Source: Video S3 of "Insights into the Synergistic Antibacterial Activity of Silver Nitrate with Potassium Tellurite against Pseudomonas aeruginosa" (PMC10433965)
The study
The authors expose the bacterium Pseudomonas aeruginosa to silver nitrate (Ag), potassium tellurite (Te) or both, and study how these act on the cells. They also test the same agents on an animal, the nematode Caenorhabditis elegans.

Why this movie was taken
It is the Ag+Te film in a set of five; the others show silver alone, tellurite alone, gentamicin, and a phosphate-buffered saline control. Four to six synchronized L2 larvae were placed on agar plates containing 10 times the bacterial MIC (1.25 mM Ag + 2.5 mM Te), with E. coli as food; the agents kill this food during the first day. Plates were followed for 5 days, recording live worms, motility, body size and any offspring. It is a single unstained view through a microscope; no fluorescent marker is described for it. The opening label reads "Ag+Te Day 1"; a pink arrow is drawn on the frame. Strain, scale and frame interval are not given; the day of later, unlabelled frames is uncertain.

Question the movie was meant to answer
How do the number, movement and size of worms on Ag+Te plates compare between the days filmed?

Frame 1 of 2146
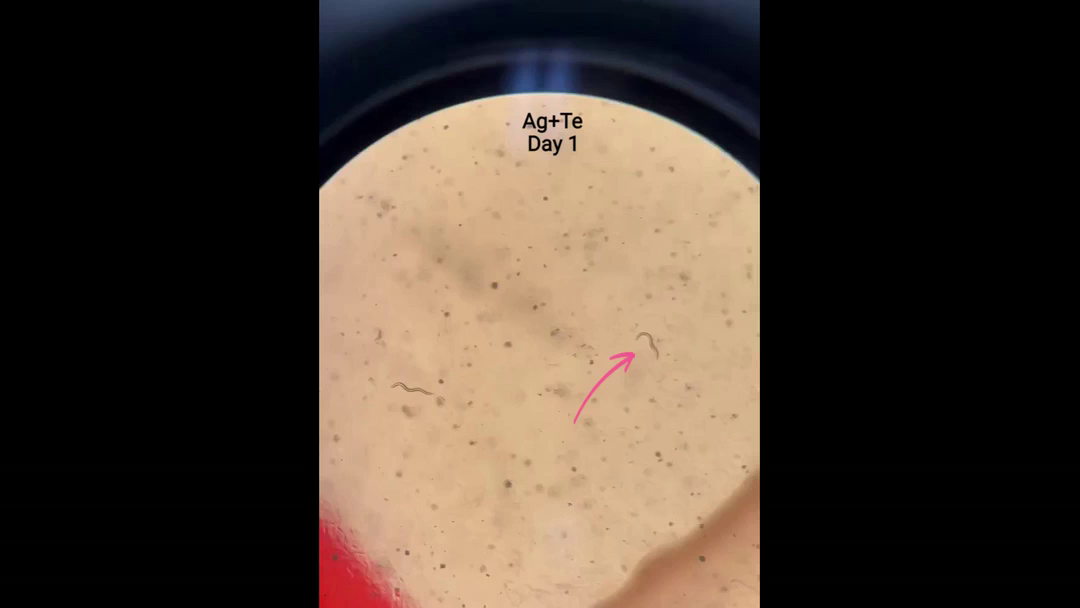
Each nematode is a small hydrostatic animal: pressurised fluid and an elastic cuticle resist its body-wall muscles. Motor neurons normally contract these muscles alternately on the dorsal and ventral sides, so bends travel along the body and push the larva over agar. The pharynx pumps in bacteria, and that food supports growth and moults. On good food, L2 larvae generally become egg-laying adults within about two to three days, so size, movement and offspring together report on health.

Silver ions bind protein thiols and tellurite oxidises cellular thiols; the worm could take up both by swallowing, and perhaps across the cuticle. The experiment asks whether doses that kill bacteria spare the animal. Because the agents also kill the E. coli, poor growth could reflect poorer food as well as direct toxicity.

On Day 1, at least two slender larvae are clear. The arrowed one is hooked through a deep bend, while the other holds several shallow waves along its body. Such postures fit working muscles, but a still frame cannot prove movement or survival. No eggs or offspring are evident, as expected for larvae. The scattered dark specks may be precipitate or debris; their identity is unknown.

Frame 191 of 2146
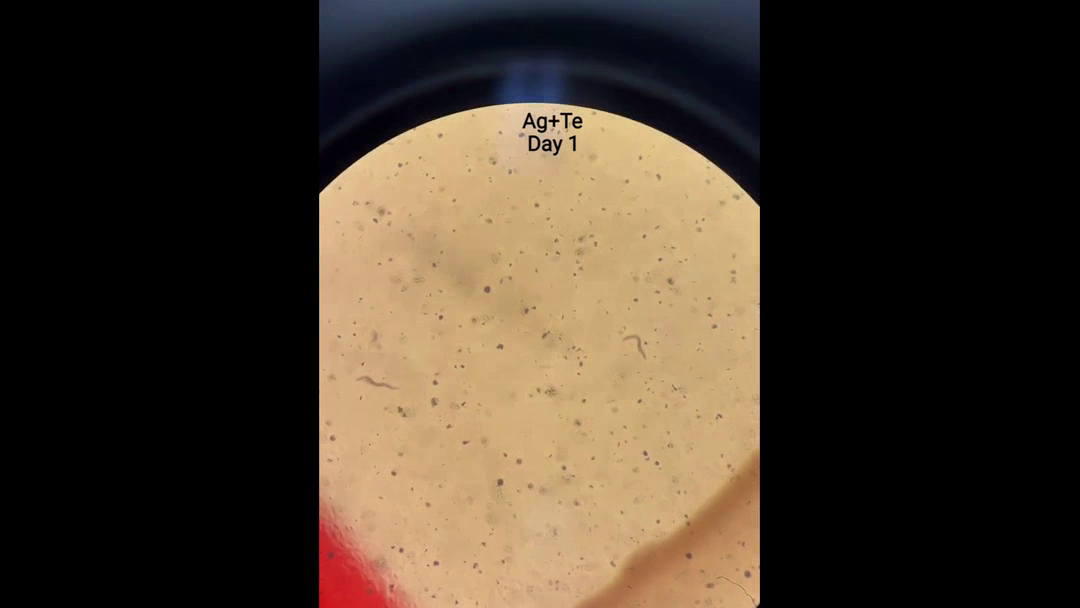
Both larvae are alive on Day 1, and their neuromuscular systems still work despite the silver and tellurite. The larva that was not arrowed at first crawls steadily, ending most of a body length from the specks it lay beside. Its shallow waves keep changing shape, as expected if dorsal and ventral muscles are still contracting alternately and pushing against the agar. Its head end cannot be identified, so this could be forward or backward crawling.

The originally arrowed larva barely shifts against the nearby specks, but its hooked end relaxes and then bends again. It is therefore not paralysed. It may be pausing or foraging in place, or be slowed by the agents; this short view cannot separate these.

Neither larva visibly grows, and no eggs or offspring are evident. Without a frame interval, crawling speed cannot be judged. The extra specks reflect sharper focus, not fresh precipitate.

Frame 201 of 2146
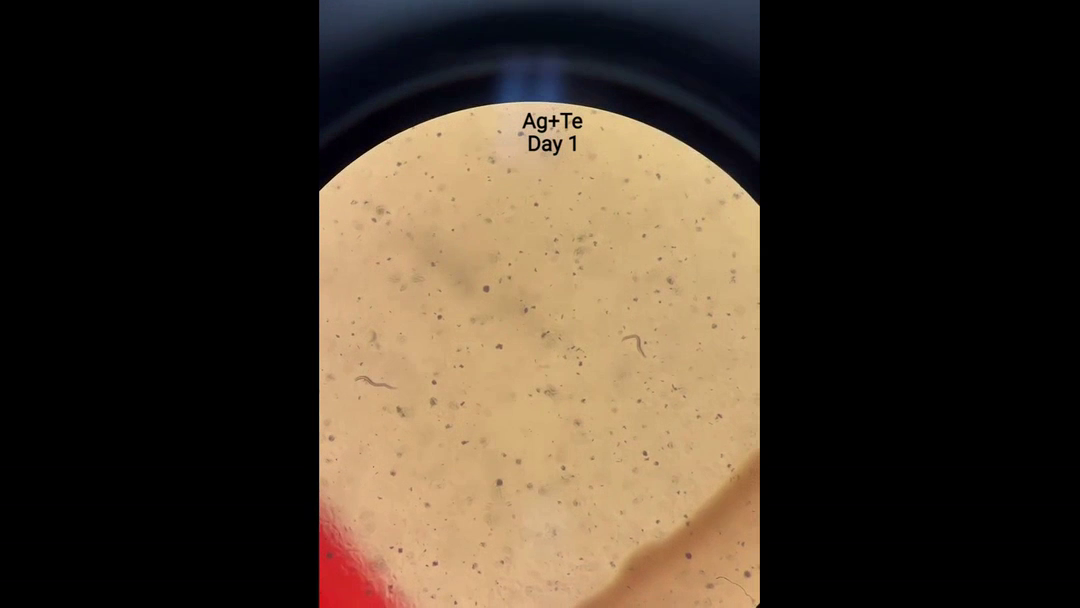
Neither larva visibly crawls or changes its bends over this short stretch. Both shift only as much as the specks around them, so the small displacement belongs to the whole view and is not locomotion. The larva that had been crawling keeps its shallow waves, and the other keeps its hook.

This does not point to paralysis, because both animals bent their bodies earlier on Day 1. Ten frames may simply be too brief to catch much of a bending cycle; alternatively, the larvae may be pausing, as C. elegans commonly does on agar. A held bend also does not mean the muscles are idle, since sustained muscle tone, body stiffness and the grip of the agar's surface film can all hold a posture. The interval therefore adds no evidence for or against silver and tellurite slowing the worms.

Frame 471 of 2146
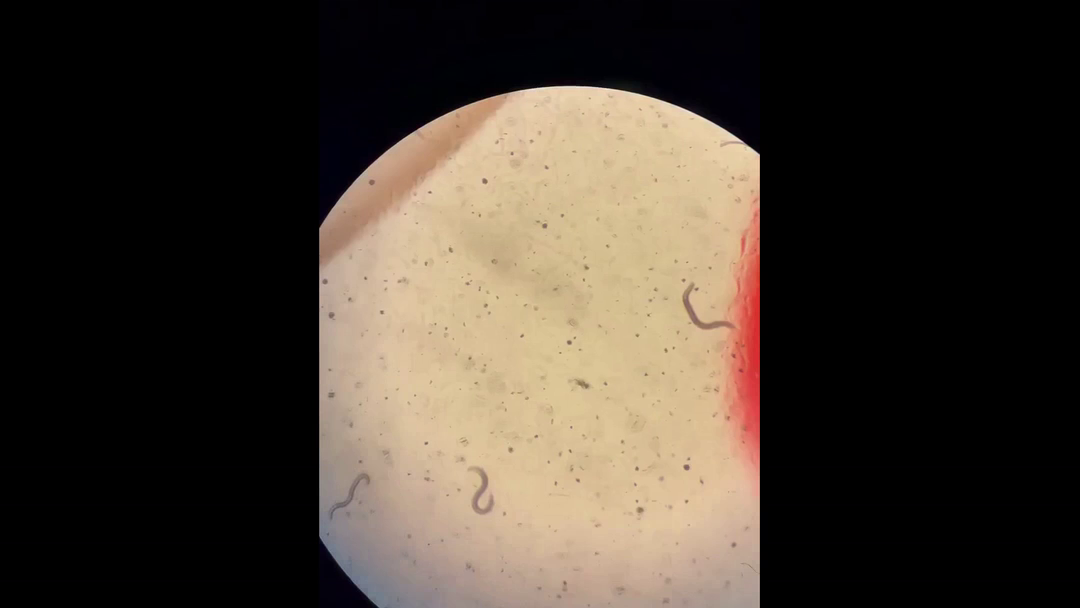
Both Day 1 larvae go on driving bends along their bodies, so the still posture in the last note was only a pause. One crawls most of a body length toward the edge of view, then slows. The other advances little past the specks, but reshapes from a hook into an arch and then an S, so its dorsal and ventral muscles still respond to motor neurons.

The film then cuts to an unlabelled, probably later day. Three whole worms are visible, about 1.6 to 2.2 times as long as the larvae and clearly thicker; a thin, curved body at the edge may be part of a fourth. If magnification is unchanged, the worms have roughly doubled in length despite silver and tellurite. The circle of view looks the same size, but the eyepiece sets that, so it cannot test the scale. They could have stored food eaten before the E. coli died, or eaten the dead cells, which can support C. elegans growth (PMC10514698). Their deep curves suggest muscle tone, but movement cannot be judged yet. No eggs or offspring are clear.

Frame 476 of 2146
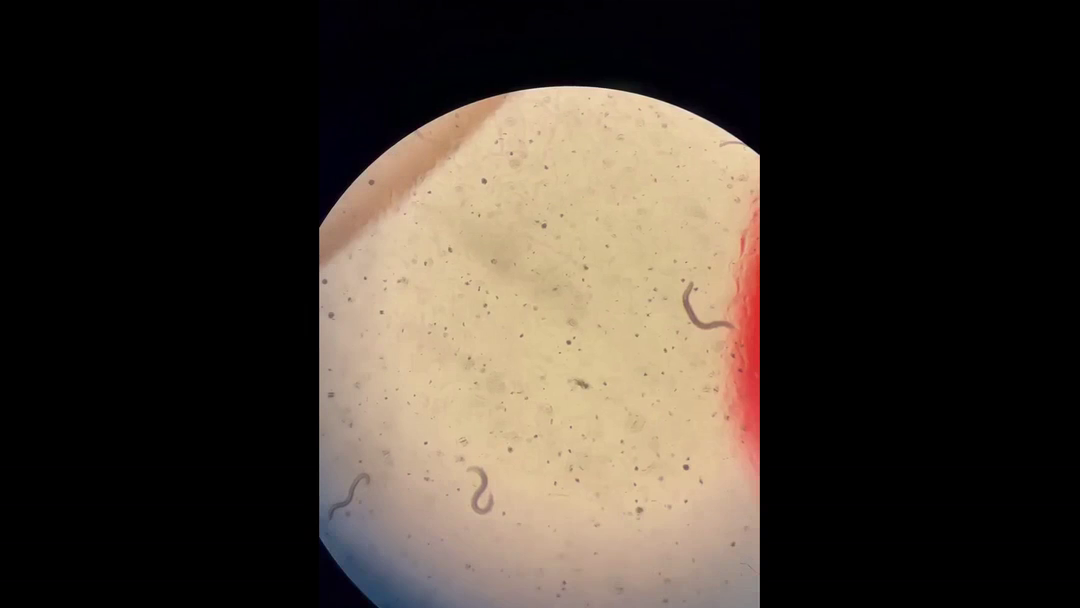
None of the three whole worms visibly crawls or passes a bend along its body over these five frames. Each keeps its curve, and the worms shift only about as far as the nearby specks, so the small displacement belongs to the view. The slimmest worm's tapered end may move slightly more, but too little to count as a muscle-driven bend.

This cannot show whether silver and tellurite have slowed these older animals. The Day 1 larvae also held still over ten frames and then crawled, so a gap this short easily falls within a pause or a small part of a bending cycle. Survival is also unproven for this later scene: deep curves fit living muscle tone, but a dead worm can keep a curved shape too. Bends that form and travel over a longer stretch would settle it.

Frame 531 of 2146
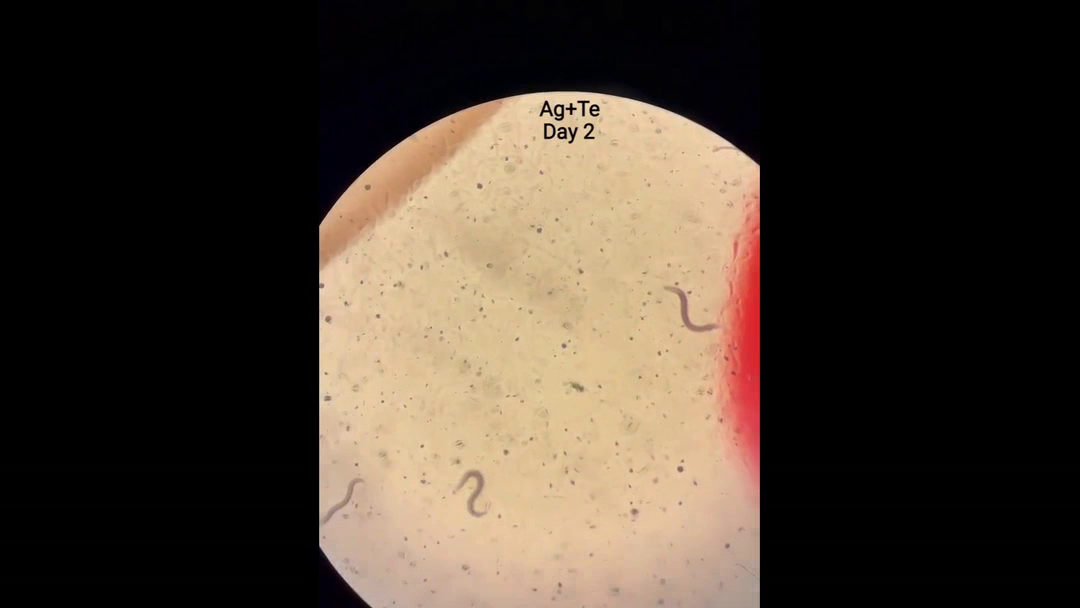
All three whole worms are alive, and the label now dates this scene to Day 2, so a day on silver and tellurite has not paralysed them. The S-shaped worm gives the clearest evidence: its upper end lengthens into a fuller bend while the hook at its other end shortens. Its curves stay nearly in place beside the specks as the body slides through them. This is typical C. elegans crawling, with muscle waves passing backward along the body while the agar's surface film resists sideways slip.

The worm beside the coloured mark swings its free end to the opposite side and draws its other end away from the mark. The slimmest worm slides slightly toward the edge of view as its hook straightens. Each advances only a fraction of a body length, but slowing cannot be judged without a frame interval. The thin body at the far edge does not move, so whether it is a fourth worm stays open. No eggs or offspring are evident.

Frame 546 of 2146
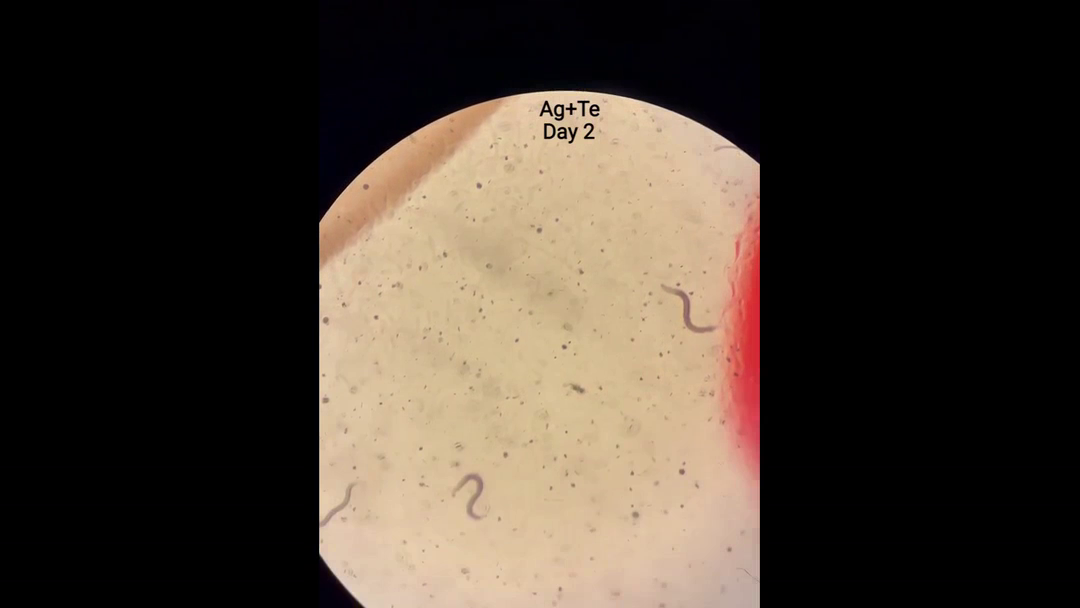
Two of the Day 2 worms keep crawling slowly, so the movement in the last note was not a single twitch. The slimmest worm continues toward the edge of view: its hooked end straightens early and draws back along the body line by more than the nearby specks shift. The worm beside the coloured mark slides slightly away from it, its free end reaching forward as its other end follows. This fits body-wall muscles still passing bends along the body, though each worm advances only a small fraction of its length.

The S-shaped worm nearly holds its posture. Having crawled just before, it is probably pausing rather than paralysed. Such differences between worms could reflect ordinary stop-and-go behaviour, food searching or mild toxicity, which fifteen frames cannot separate. The passing darkening is a change in illumination, not in the animals.

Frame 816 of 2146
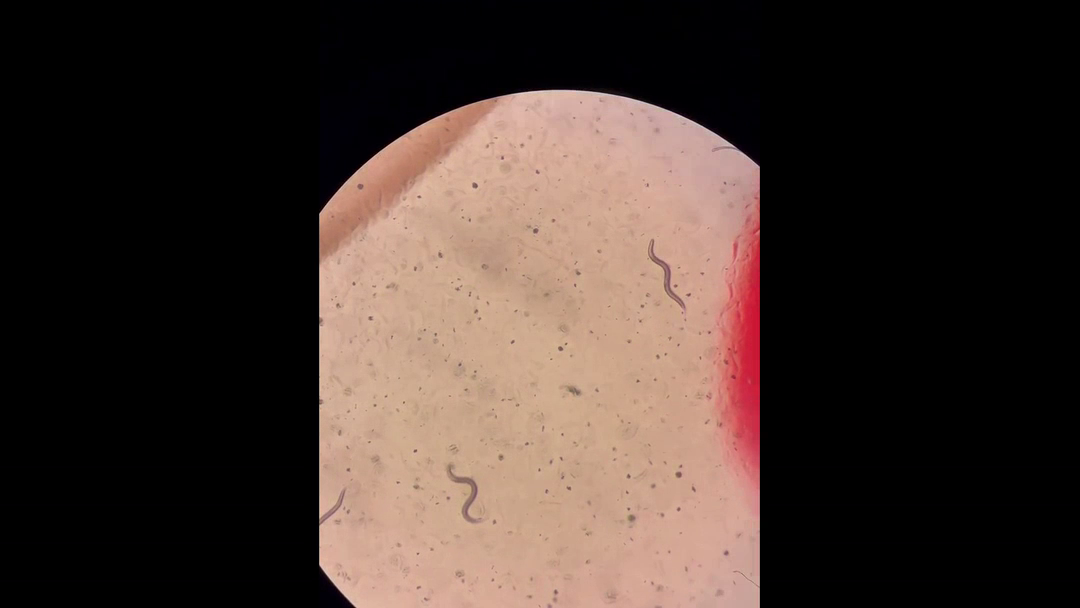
Forward crawling, reversal and steering all still work in these Day 2 worms, so silver and tellurite have spared both the body-wall muscles and the nerve circuits that set direction. The worm beside the coloured mark crawls roughly half a body length away from it. Its leading end swings from side to side while the finely tapered end follows, so it is probably moving head first.

The S-shaped worm reaches out along a straighter path as its far hook shortens, then draws back through almost the same curves and bends its reaching end a new way. This supports the earlier reading of a pause. In C. elegans, separate motor neuron classes drive forward and backward waves, and worms often reverse before reorienting. The slimmest worm also slips outward, then partly returns.

Frequent reversals could reflect local food searching, since the E. coli are dying, or avoidance of the chemicals. The thin curved body at the edge again keeps its shape and place; it may be a fibre, or a resting or dead worm. No offspring are evident.

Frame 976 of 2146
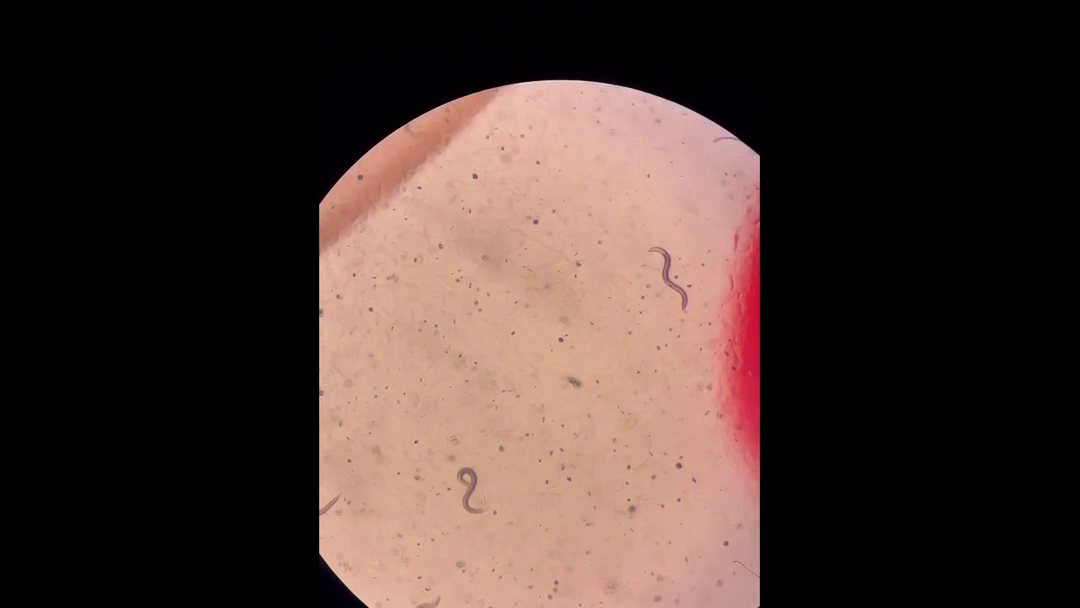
Both fully visible Day 2 worms advance a little, then back up and bend the front end sharply, so silver and tellurite have not abolished this reversal-and-turn sequence. The worm nearest the coloured mark creeps forward, then slides tail first by roughly a sixth of its length as its leading end hooks sideways. The S-shaped worm reaches out while its trailing hook shortens, draws back, then curls its front end until it almost touches its own body.

That curl resembles the start of an omega turn, in which C. elegans contracts muscles strongly on one side, usually ventral, to reorient after reversing. Whether it finishes in a new direction is not yet shown. Food search and avoidance of the chemicals both remain possible.

The slimmest worm slips farther out of view, while the thin edge body stays still relative to the specks. A thick body part appears at another edge of the view, probably another of the four to six animals plated rather than offspring.

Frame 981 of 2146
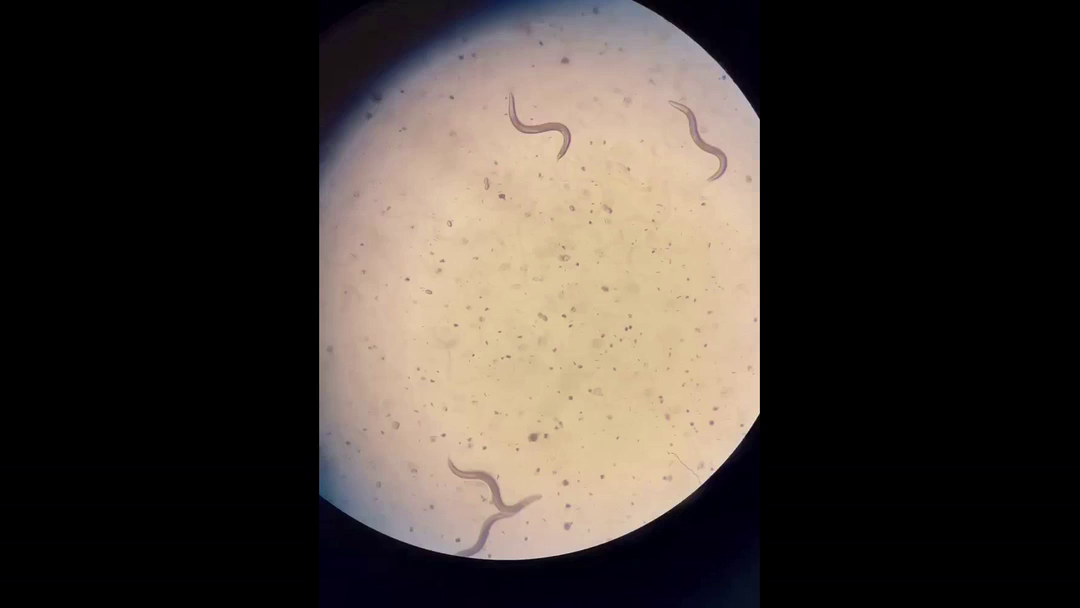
The worms have probably become egg-laying adults despite silver and tellurite. The film cuts to a new scene, unlabelled but probably a later day, where four animals are visible. The three seen whole are roughly 1.4 times as long as the Day 2 worms and thicker, and about 2.8 times the Day 1 length if the scale has held. The agar offers a better ruler: at least five small, smooth-rimmed ovals with pale centres, some touching in pairs, look like laid eggs, and none so clear was seen before. If they are C. elegans eggs, usually about 50 micrometres long, the worms measure about 17 egg lengths, or nearly 0.9 mm, which fits young adults. Growing and making eggs would mean they still obtain and use nutrients, perhaps from dead E. coli or reserves.

All hold smooth S-shaped bends, but survival and movement cannot be judged yet. Two bodies touch, which may be a chance encounter. No hatched offspring are evident; the fine thread keeps its place within the optical field across the cut, so it is probably a fibre in the optics, not a hatchling.

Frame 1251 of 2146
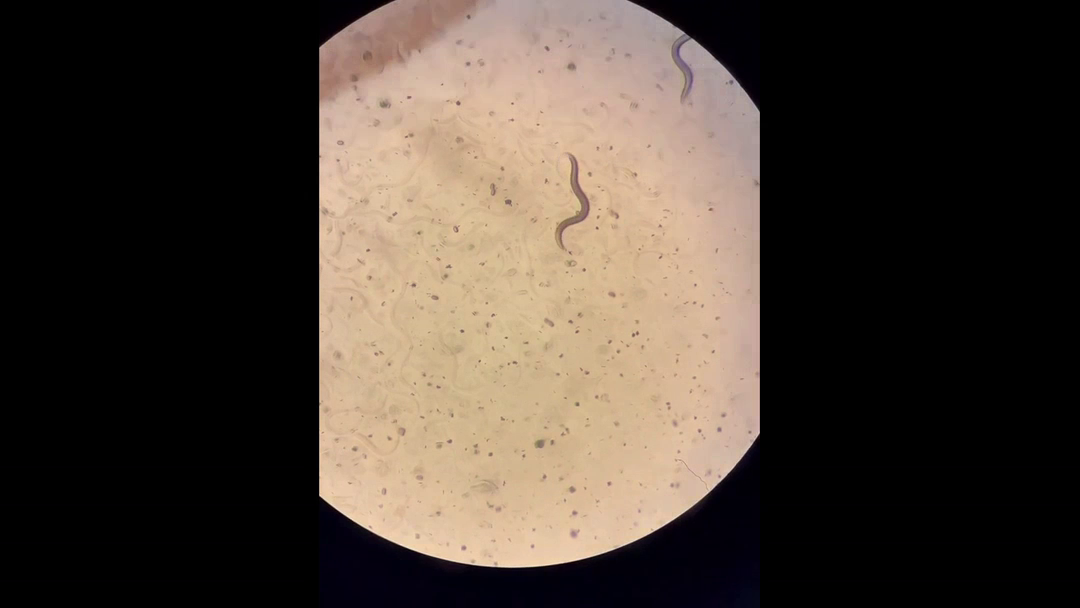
All four Day 3 worms are alive and moving, so three days on silver and tellurite have not abolished crawling, reversing or sharp turning. The label now dates this scene. The central worm first backs up: its finely tapered tail leads through the body's curves and hooks to one side while the blunter head follows. The head then curls into a tight loop, slides back alongside the body and drives off in a new direction, leaving a shallow S about half a body length from the start. This is a complete reversal, omega turn and forward run, a sequence C. elegans uses to reorient (PMC4653917) and which was only begun on Day 2. It needs strong one-sided muscle contraction followed by controlled relaxation, so motor circuits and muscles remain coordinated.

The touching pair separates and leaves the view, while the fourth worm crawls steadily outward until only part of it shows. The falling count therefore reflects movement out of view, not death. Faint, fixed winding lines on the agar are probably tracks pressed by earlier crawling, now easier to see under the changed lighting. Food searching and avoidance both fit. The egg-like ovals stay whole and no hatchlings are evident.

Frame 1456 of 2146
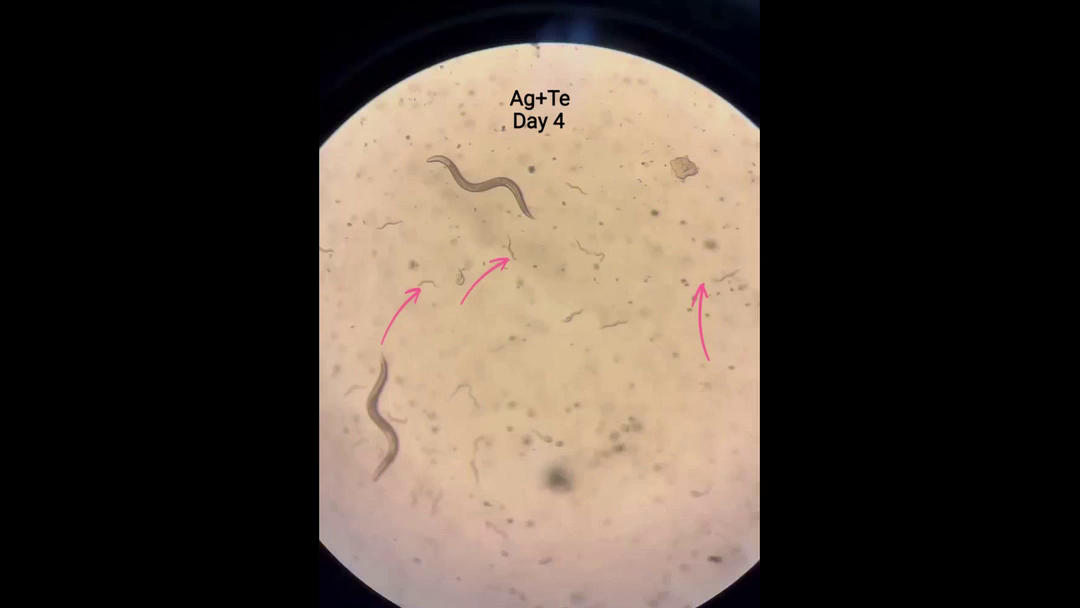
At least some of the worms have reproduced on the silver and tellurite plate. The new Day 4 scene shows two large worms among a dozen or more slender ones about a fifth as long, and arrows mark some of these. They are smaller than the Day 1 larvae, so they are almost certainly newly hatched L1s, not survivors that failed to grow.

Gonad development, fertilisation and embryogenesis have therefore all worked. *C. elegans* hermaphrodites usually self-fertilise, and embryos take roughly half a day or more to hatch, which fits egg laying already under way by Day 3, as the ovals suggested. Hatching inside a starved mother is possible, but neither large worm shows it. Brood size cannot be judged from one field, nor Day 4 movement from one moment.

Before the cut, the central Day 3 worm crawled head first for about a body length with travelling bends. The edge worm backed tail first into view by about a quarter of its length, then went forward again, so its absence was travel, not death, and reversal still worked.

